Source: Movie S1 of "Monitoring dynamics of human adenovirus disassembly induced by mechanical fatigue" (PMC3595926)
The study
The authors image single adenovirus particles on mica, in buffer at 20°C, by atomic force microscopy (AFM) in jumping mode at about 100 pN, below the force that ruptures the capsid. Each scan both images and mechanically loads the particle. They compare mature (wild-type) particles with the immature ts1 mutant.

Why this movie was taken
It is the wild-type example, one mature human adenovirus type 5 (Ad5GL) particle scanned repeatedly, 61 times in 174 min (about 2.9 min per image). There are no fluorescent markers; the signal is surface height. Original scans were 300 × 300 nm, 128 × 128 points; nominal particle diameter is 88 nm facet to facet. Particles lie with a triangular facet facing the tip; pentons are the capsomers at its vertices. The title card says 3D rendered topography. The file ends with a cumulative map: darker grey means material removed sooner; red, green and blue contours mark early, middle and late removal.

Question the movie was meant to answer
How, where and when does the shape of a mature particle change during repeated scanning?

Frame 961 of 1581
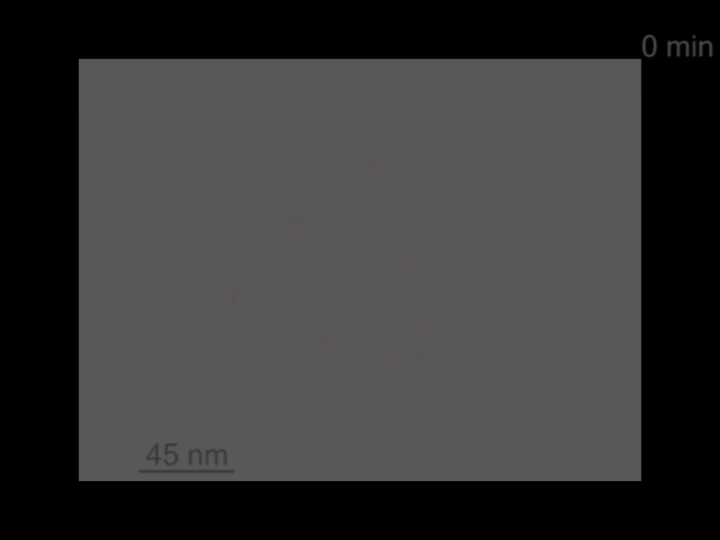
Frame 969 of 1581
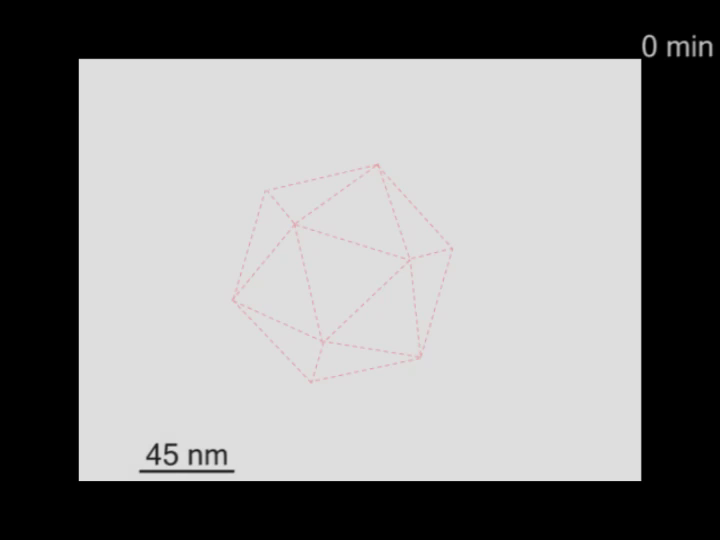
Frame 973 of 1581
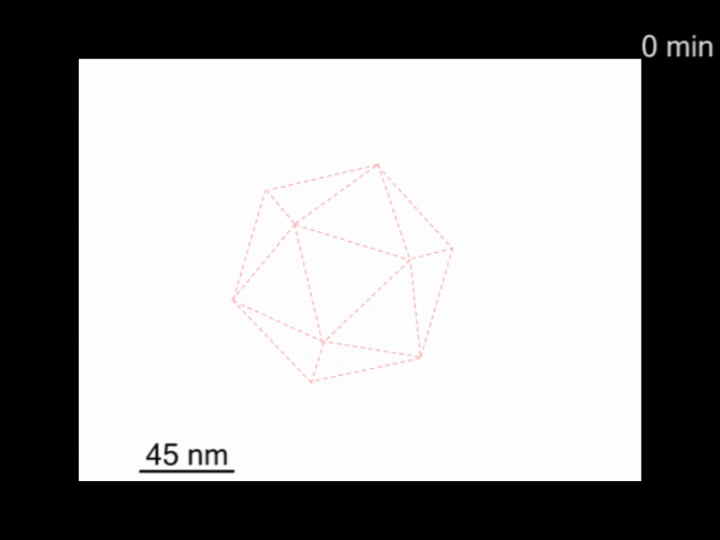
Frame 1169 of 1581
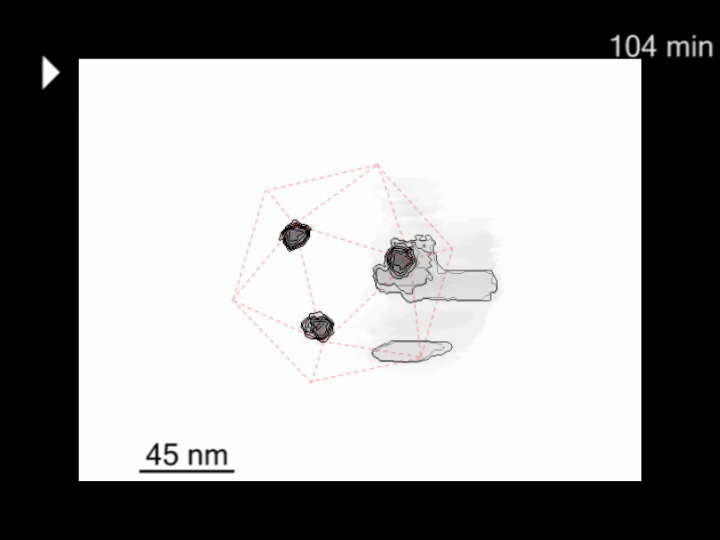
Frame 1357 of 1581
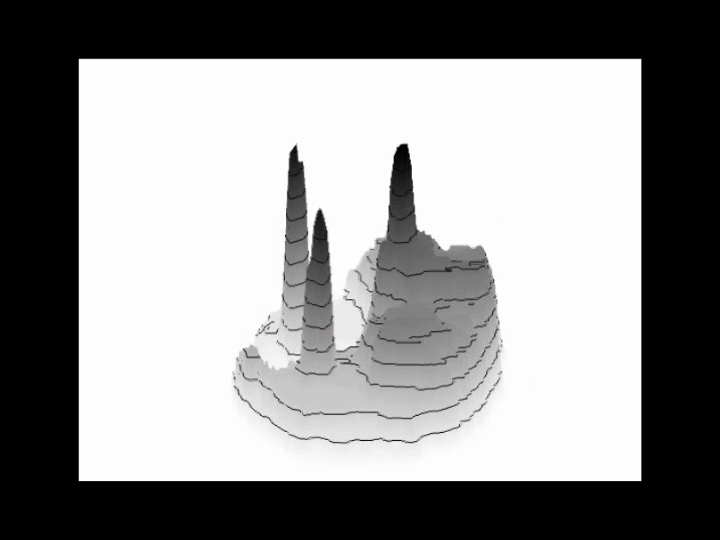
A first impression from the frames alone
The second stage may also go vertex by vertex, picking out each next-tier vertex in turn. Seen: after the three upper-corner patches, map loss appears near the flank vertex across the edge joining the 11 and 22 min corners (isolated patch by 104 min). A finger then runs toward the flank vertex across the 11-17 min edge (126-146 min). An isolated patch follows at the vertex across the 17-22 min edge (by 146 min). Two of the three patches are detached from the advancing front. My notes treated these separately as extra weak points or a creeping front. Together they suggest a hierarchy in which further vertices fail before much of the hexon lattice between them, so 'crumbling' may include more penton or peripentonal losses. Inference: the first two of these vertices neighbour the first empty one and the last does not. Caution: the 104 min patch is stretched along the scan lines, and flank positions are tip-blurred.

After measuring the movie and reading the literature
Virus shell's corner-by-corner second stage not shown
After its three upper corners are lost, this one adenovirus shell mostly crumbles from one empty corner; of three next corners said to fail in turn, none clearly fails as its own lasting, separate event, although this map cannot rule it out.

The claim needs raw height traces, a rotated scan axis and all seven mature particles; none is available here. What can be tested is one cumulative map, the topography behind it, and four other movies.

The proposal is that once the three upper pentons are gone, the next vertices fail in turn ahead of the hexon wall. I timed the first lasting loss at each pixel. The method finds obvious cases: upper corners R and L lead their surroundings by 65-135 min.

Of three flank vertices, none is clearly a separate event. The one across the 11-22 min edge starts at 84 min as streaks that merge into a band 3.4 times longer along the scan line than across. It leads the shell between it and the empty corner by one to three scans. Three other detached patches at 94 min lie 18-24 nm from any vertex. Its loss is lasting, so it is not a one-scan error. The finger toward the vertex across the 11-17 min edge moves outward and reaches the vertex last, at about 128 min. The vertex across the 17-22 min edge has a compact patch from about 120 min, 13-25 min ahead of the shell beside it. It appears as the particle jumps and its lower side collapses at 121 min, and its count nearly stops growing after 138 min, as if the site reads as present again. A known vacancy, L, stalls too, and the rim at that row shows no clean shift, so displacement is plausible but unproved.

One test favours the claim. When the flank triple is rotated about the facet, the true angle gives the earliest mean loss of 12 angles at one radius, and nearly ties at the other. With one particle, one dominant side and dependent angles, this keeps the idea alive without establishing it.

In the other movies, 0 of 4 show a second tier failing after the first. In 2 of 4 a single flank vertex goes early, with or before upper ones; the paper labels these alpha in Fig 5 and treats them as seeds. It also says mature crumbling spreads from one vacancy without a geometric pattern. A crumbling front from vacancy R fits most of what is seen here, and that is published. What remains new is a possible lead at two flank vertices of one particle, cause untested.

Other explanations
1. Flank pentons or peripentonal hexons fail before the lattice between them (about 18%). For: rotation test at 100 px; f_LB leads by 13-25 min; f_RB leads by 1-3 scans; compact flank vertex losses in s4 (onset 0.12 of the run, ring 0.53) and s6 (0.27, ring 0.64). Against: f_LR; non-vertex patches; f_LB count stalls; no sequence in other movies.
2. f_LB is rim displacement when the particle jumped at 121 min (about 55% for that patch alone). For: timing, stalled count, 10-20 px retreat of the left rim at row y=200. Against: no clean retreat at the patch row; the patch lasts several scans.
3. Distance from R sets timing. For: f_LR is average for its distance (46-50% of matched points earlier). Against: f_RB is earlier than matched points (91 against 137 min), though these include the long-intact left side.

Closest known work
PMC3595926 (opened) is nearest: same particle, same map; vertices as weak points, a lateral vertex as a seed, one crumbling front. Left as new: only the possible lead of f_LB (and slightly f_RB) in this particle.
PMC10081844 (opened, passages): Ad5-wt and Ad5 without protein V under fatigue; topmost pentons lost, then gradual rupture; no second-tier order in the passages read.
PMC13031453 (opened, passages): review of AFM of viruses, tip dilation and fatigue; cites Martin-Gonzalez 2021 (Phys Rev X, Long-range cooperative disassembly and aging during adenovirus uncoating), which I could not open and which may treat order of vertex loss.
PMC6408523 (not opened, search text only): enterovirus loses adjacent pentamers on genome release; different capsid.

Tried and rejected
Withdrawn from my first version: that both detached patches were marks of single disturbed scans. The f_RB count keeps rising to the end. Matched-distance comparison for f_RB: not decisive, the match set includes the intact side. First left-rim tracker hit the panel edge; the segmented one is noisy. Brightness as height: confounded by shading. Nanometre values use the map's scale bar; registration on the three circled pentons gives a map-to-topography scale of 0.65 although both bars read 45 nm at nearly equal length, so they are approximate. The stalled count at f_LB is weakened because vacancy L stalls too.

